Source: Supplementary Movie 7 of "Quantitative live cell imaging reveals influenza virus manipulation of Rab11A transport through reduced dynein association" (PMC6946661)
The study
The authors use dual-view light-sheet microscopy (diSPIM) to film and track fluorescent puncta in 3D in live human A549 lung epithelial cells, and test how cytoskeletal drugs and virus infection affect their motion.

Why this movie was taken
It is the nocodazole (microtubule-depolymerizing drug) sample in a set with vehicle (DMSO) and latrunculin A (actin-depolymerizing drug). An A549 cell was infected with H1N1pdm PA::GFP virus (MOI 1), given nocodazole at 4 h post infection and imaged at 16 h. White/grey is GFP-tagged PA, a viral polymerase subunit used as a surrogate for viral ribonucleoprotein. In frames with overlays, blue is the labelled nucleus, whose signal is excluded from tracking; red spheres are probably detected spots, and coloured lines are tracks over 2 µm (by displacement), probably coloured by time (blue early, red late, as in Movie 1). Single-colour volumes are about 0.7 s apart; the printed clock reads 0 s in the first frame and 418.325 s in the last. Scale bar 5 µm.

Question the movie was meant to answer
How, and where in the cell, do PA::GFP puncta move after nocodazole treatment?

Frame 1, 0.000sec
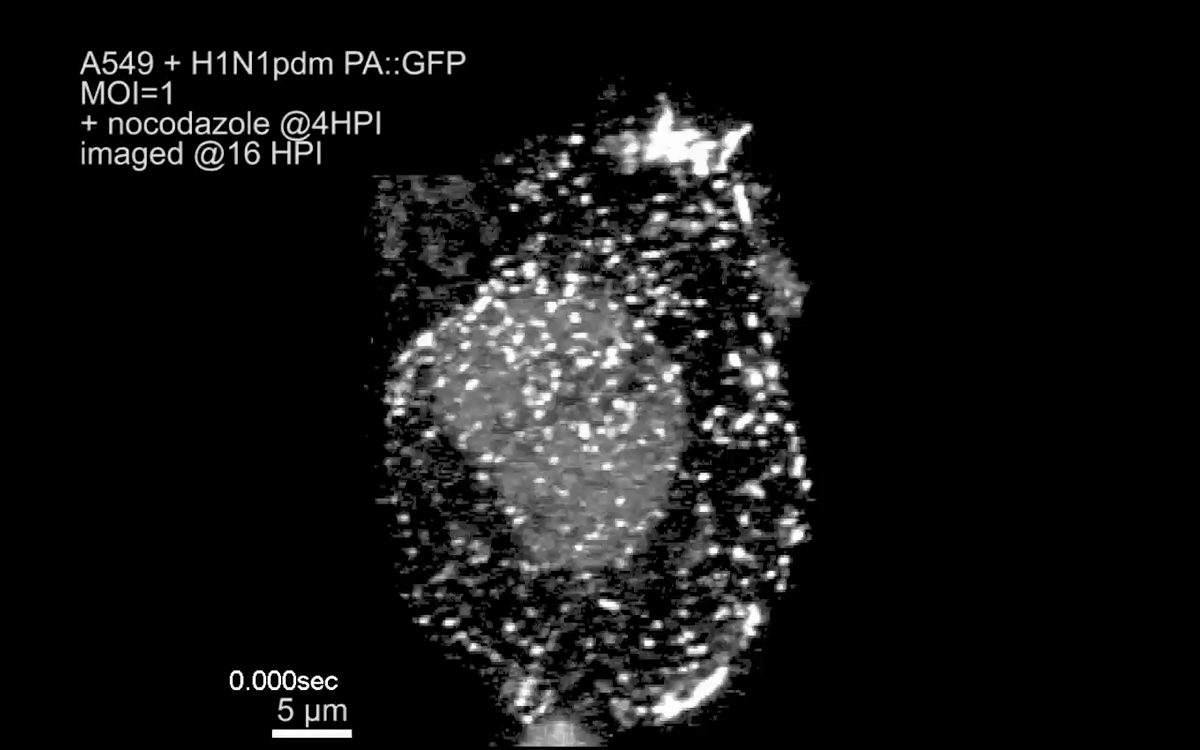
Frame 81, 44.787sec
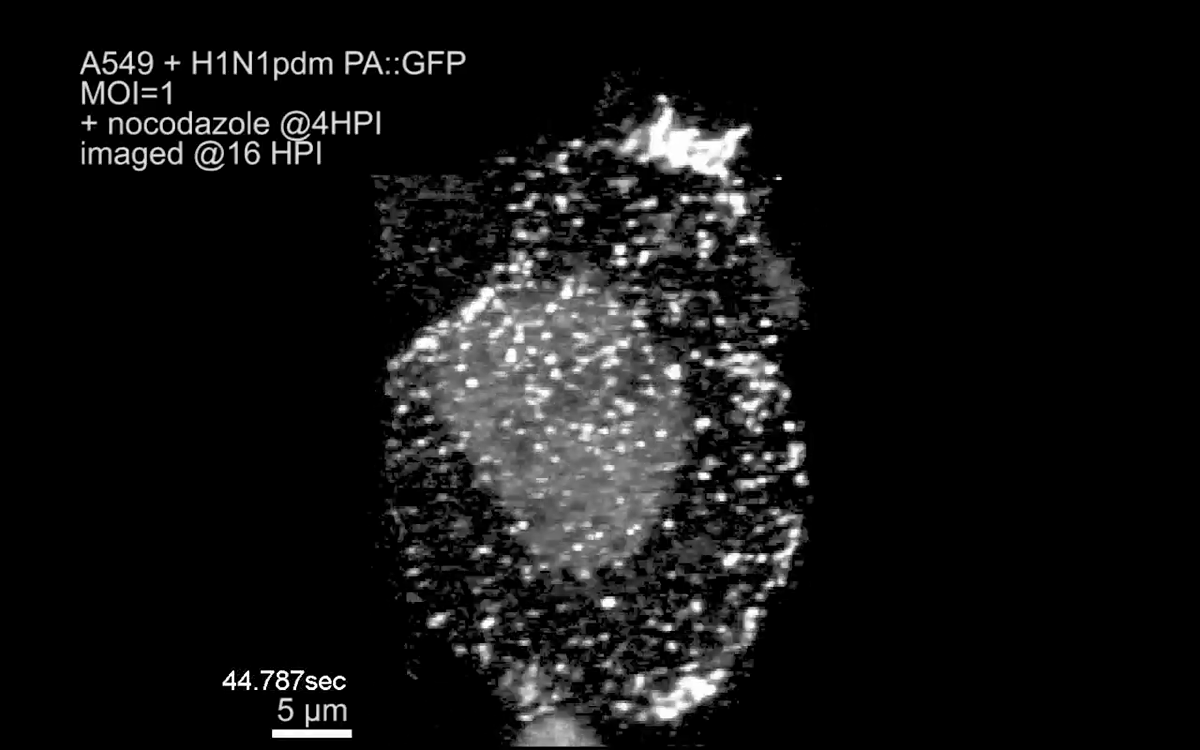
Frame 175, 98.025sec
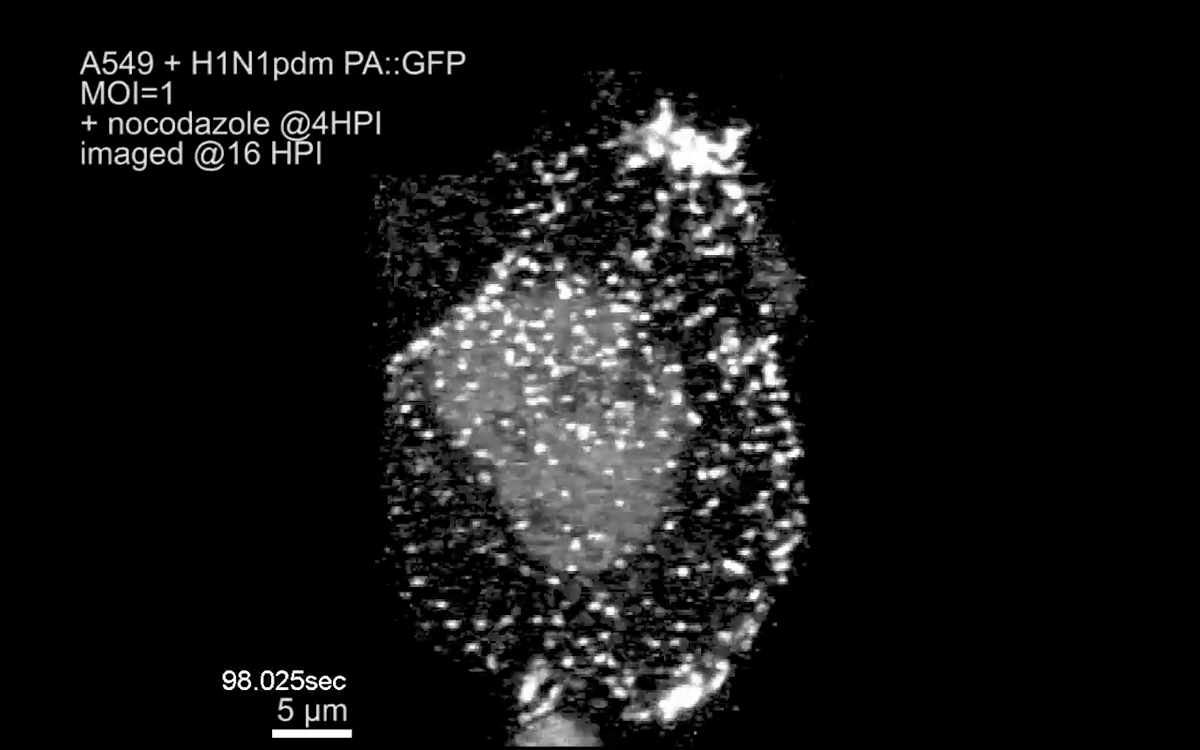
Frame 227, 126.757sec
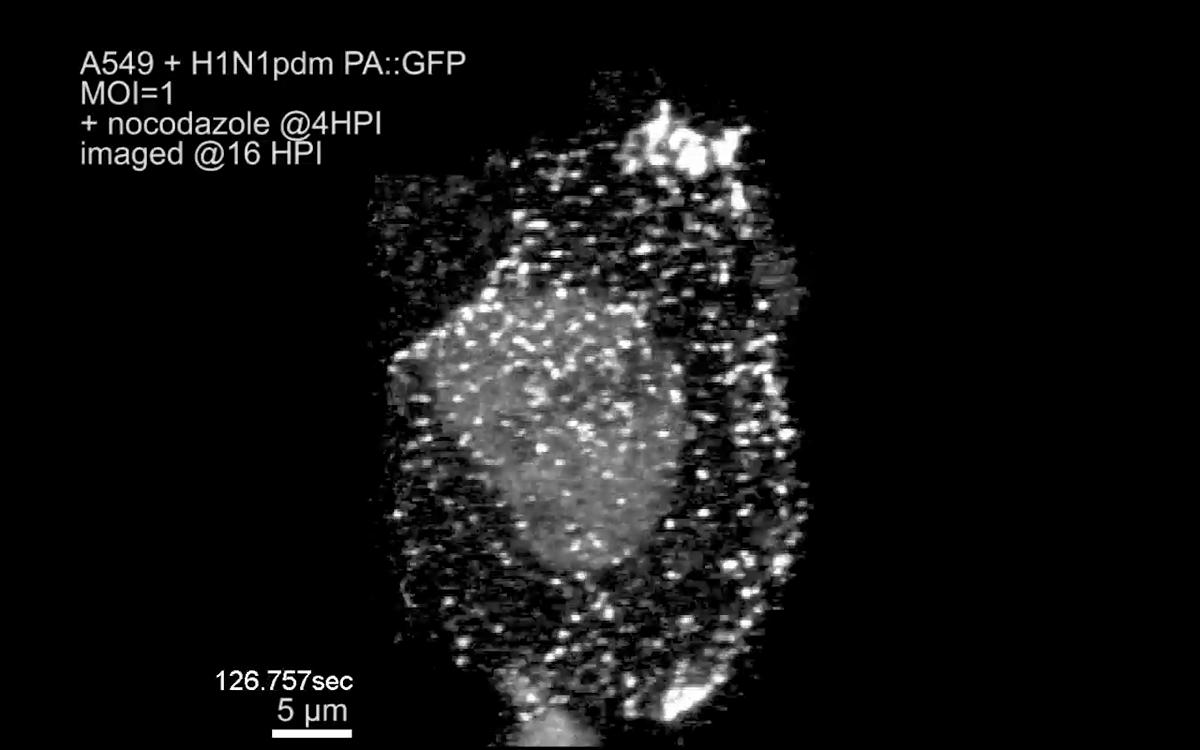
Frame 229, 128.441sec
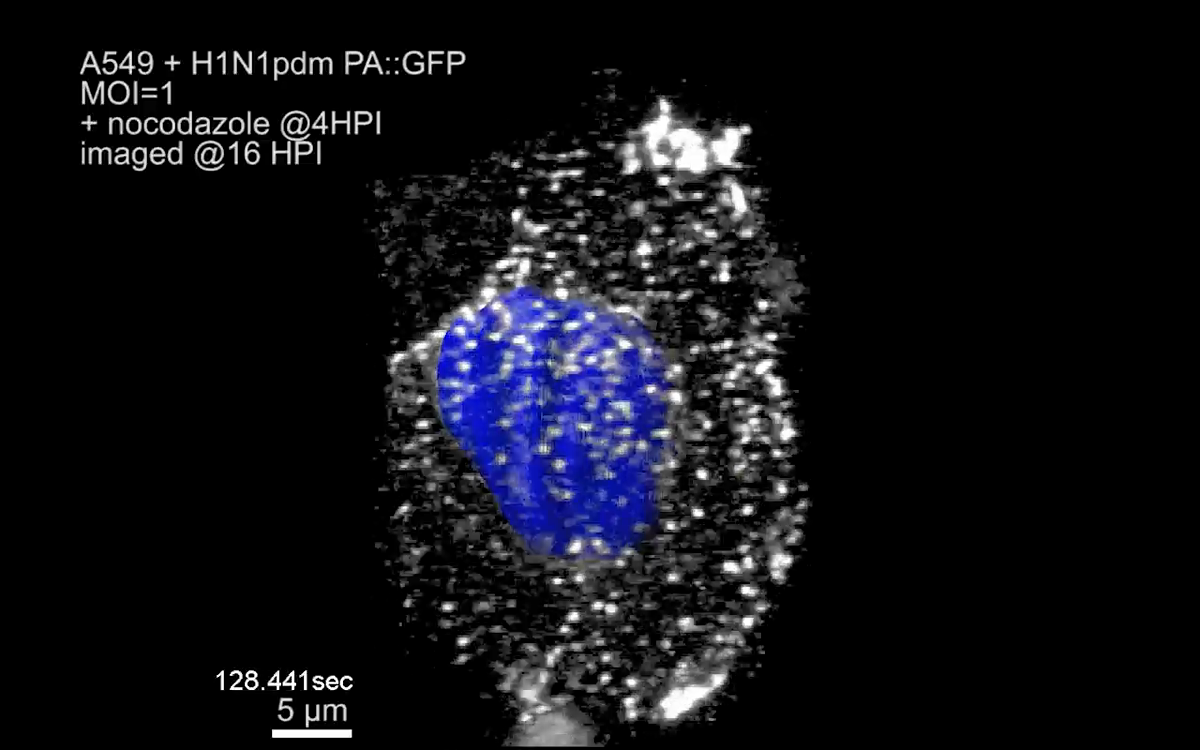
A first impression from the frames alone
Two mobility classes sit within micrometres of each other: fixed puncta over the nucleus and fast-turnover puncta beside it. Seen and measured in the notes: about 60% of sites over the nucleus are still occupied at 45 s, against near-chance occupancy in the facing and flank cytoplasm, and single sites last for minutes. The comparison in the summary gives 19% over the nucleus in the DMSO cell, so this could be where nocodazole has its clearest effect, although it is one cell each. Inference: without microtubules, vRNP membranes may dock on the nuclear envelope or perinuclear ER, or be squeezed in thin cytoplasm. The puncta could instead be PA foci in the nucleus, which would need no transport explanation.

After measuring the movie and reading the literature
Viral spots over the nucleus stay put
In one infected cell treated to remove microtubules, most bright influenza polymerase spots lying over the nucleus stayed nearly fixed for a minute or more, while equally bright spots a few micrometres away kept moving; what holds them, and whether the drug is the cause, is untested.

In one nocodazole-treated, influenza-infected cell, PA::GFP puncta move least over the nucleus. There 69% of sites still hold a spot after 45 s and 54% after 90 s, against 10% by chance. Equally bright puncta 1-3 µm outside keep 26% at 45 s, and those at 3-6 µm keep 13%. Linked single spots agree: mean squared displacement over 5.6 s is 0.017 µm² over the nucleus and 0.11-0.14 µm² beside it. The cell does not drift, threshold does not matter, and the pattern returns in a second time window without nuclear haze. It is a gradient over 2-3 µm rather than two proven classes, and cell-edge spots are also somewhat persistent.

Three tests that a biological claim needs could not be run: depth of each spot, a membrane marker, and more cells. Depth is approached only indirectly. When the blue nuclear surface appears, 73% of 64 sites keep a spot (chance 24%), and the spots that remain are just as static. This favours positions outside the drawn nucleus. Against it, 95% survive a gap without overlay, puncta per frame over the nucleus fall by a third, and the few vanished sites were static too. A mixed pool, partly intranuclear, is therefore possible.

Whether nocodazole causes it is open: one cell against one. In the DMSO cell 30-33% persist over the nucleus at 45 s, not the 19% first reported; in a later window the DMSO nucleus does not stand out, and a DMSO patch beside the nucleus is as persistent as over it. The other opened movies do not support the pattern: Rab11A after nocodazole is at least as static at the periphery, and latrunculin gives the opposite order, though both are poor tests.

The holding structure is unknown. Nuclear envelope or perinuclear ER is plausible, as vRNPs are found there by electron microscopy and vRNA foci lie at the external nuclear periphery. Thin cytoplasm and plasma-membrane docking would look alike.

The source paper reports whole-cell averages and finds no increase in arrest with nocodazole, which speaks against a general drug-induced arrest but ignores signal inside the drawn nucleus. A reviewer asked for motion by location and it was deferred. Supplementary Fig. 8 and Avilov 2012 remain unopened. What is left as new is a one-cell position map of mobility. The deposited volumes (nine nocodazole, ten DMSO cells in Fig. 4) could settle depth and drug effect.

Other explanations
1. Intranuclear PA foci (about 25%). For: the sites and puncta lost under the overlay, and the 7 vanished sites that were static. Against: most sites survive; nuclear PA::mRuby is described as homogeneous (another strain, no nocodazole).
2. Docking at plasma membrane above or below the nucleus (about 15%). For: cell-edge puncta are more persistent than interior ones. Against: the edge is well below the nuclear zone. Viewing side not stated.
3. Projection/threshold artefact or mixed causes (about 10%). For: overlap of more layers beside the nucleus can lower persistence there. Against: brightness matching, haze-free phase and short-lag MSD.
Separate rivals for the drug link: (a) Cell-to-cell variation, untested at 1 vs 1; published arrest coefficients scatter about 0.38-0.70 among nocodazole cells, with mean equal to DMSO. (b) Drift in the DMSO movie: 2-3 px cumulative, up to 6 px by direct estimate; registration raises the nuclear value only to 0.33 (0.3 µm) and 0.54 (0.5 µm) vs 0.80 in nocodazole; residual drift not excluded.

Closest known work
Nearest opened: PMC3946384 (passages): multi-segment vRNA foci at the external nuclear periphery in fixed cells and a stationary PA-GFP focus in live cells. Same: both ingredients. Differs: no mobility by location; no nocodazole in passages read.
PMC5599730 (passages): nocodazole and vRNP-Rab11A colocalisation by distance from the nucleus, fixed cells; no motion by location; no marked change of cell thickness, which weakens a drug-thinned cytoplasm.
PMC5680169 (passages): electron microscopy of vRNPs at nuclear envelope, pores and remodelled ER; no live mobility.
PMC3120830 (passages): live vRNPs on microtubules; cites dispersal by nocodazole.
PMC4792379 (one passage): diffusion of PB2/NP, not puncta.
PMC6946661 (source, passages): whole-cell motion only.
Abstracts only: PMC12286409, PMC2771073. Not opened: Avilov 2012 (vRNP tracking with nocodazole/cytochalasin), the likeliest place for a nearer result.
Left as new: in one nocodazole cell, vRNP-marker mobility graded by position, lowest over the nucleus.

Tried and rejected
Rejected as explanations in Movie 7: drift, detection threshold, brightness, nuclear haze.
Measurements that went against the reading or failed:
- DMSO Movie 6, later window (frames 235-440, not drift-corrected): 0.22-0.27 inside vs 0.33, 0.26 and 0.19 at 0-1, 1-2 and 2-3 µm. So the weak DMSO nuclear persistence of the first window (0.30-0.33) does not hold at 45 s in the second.
- DMSO patch right of the nucleus: 0.36-0.37/0.15 at 45 s, as persistent as over the nucleus, so long-lived puncta are not nucleus-specific.
- Rab11A nocodazole Movie 4: the pattern is not reproduced; left periphery 0.92 and 0.88 at 4 and 8 s, nucleus 0.84 and 0.72; the nuclear 13 s value of 0.21 probably reflects view rotation. Uninfected cell and too short for a 45 s test.
- Latrunculin Movie 8: nucleus 0.28/0.13 at 3 s, cytoplasm 0.67/0.11, the opposite order; side-on view and low threshold in haze, so probably noise picks.
- First reader's 19% DMSO value not reproduced.

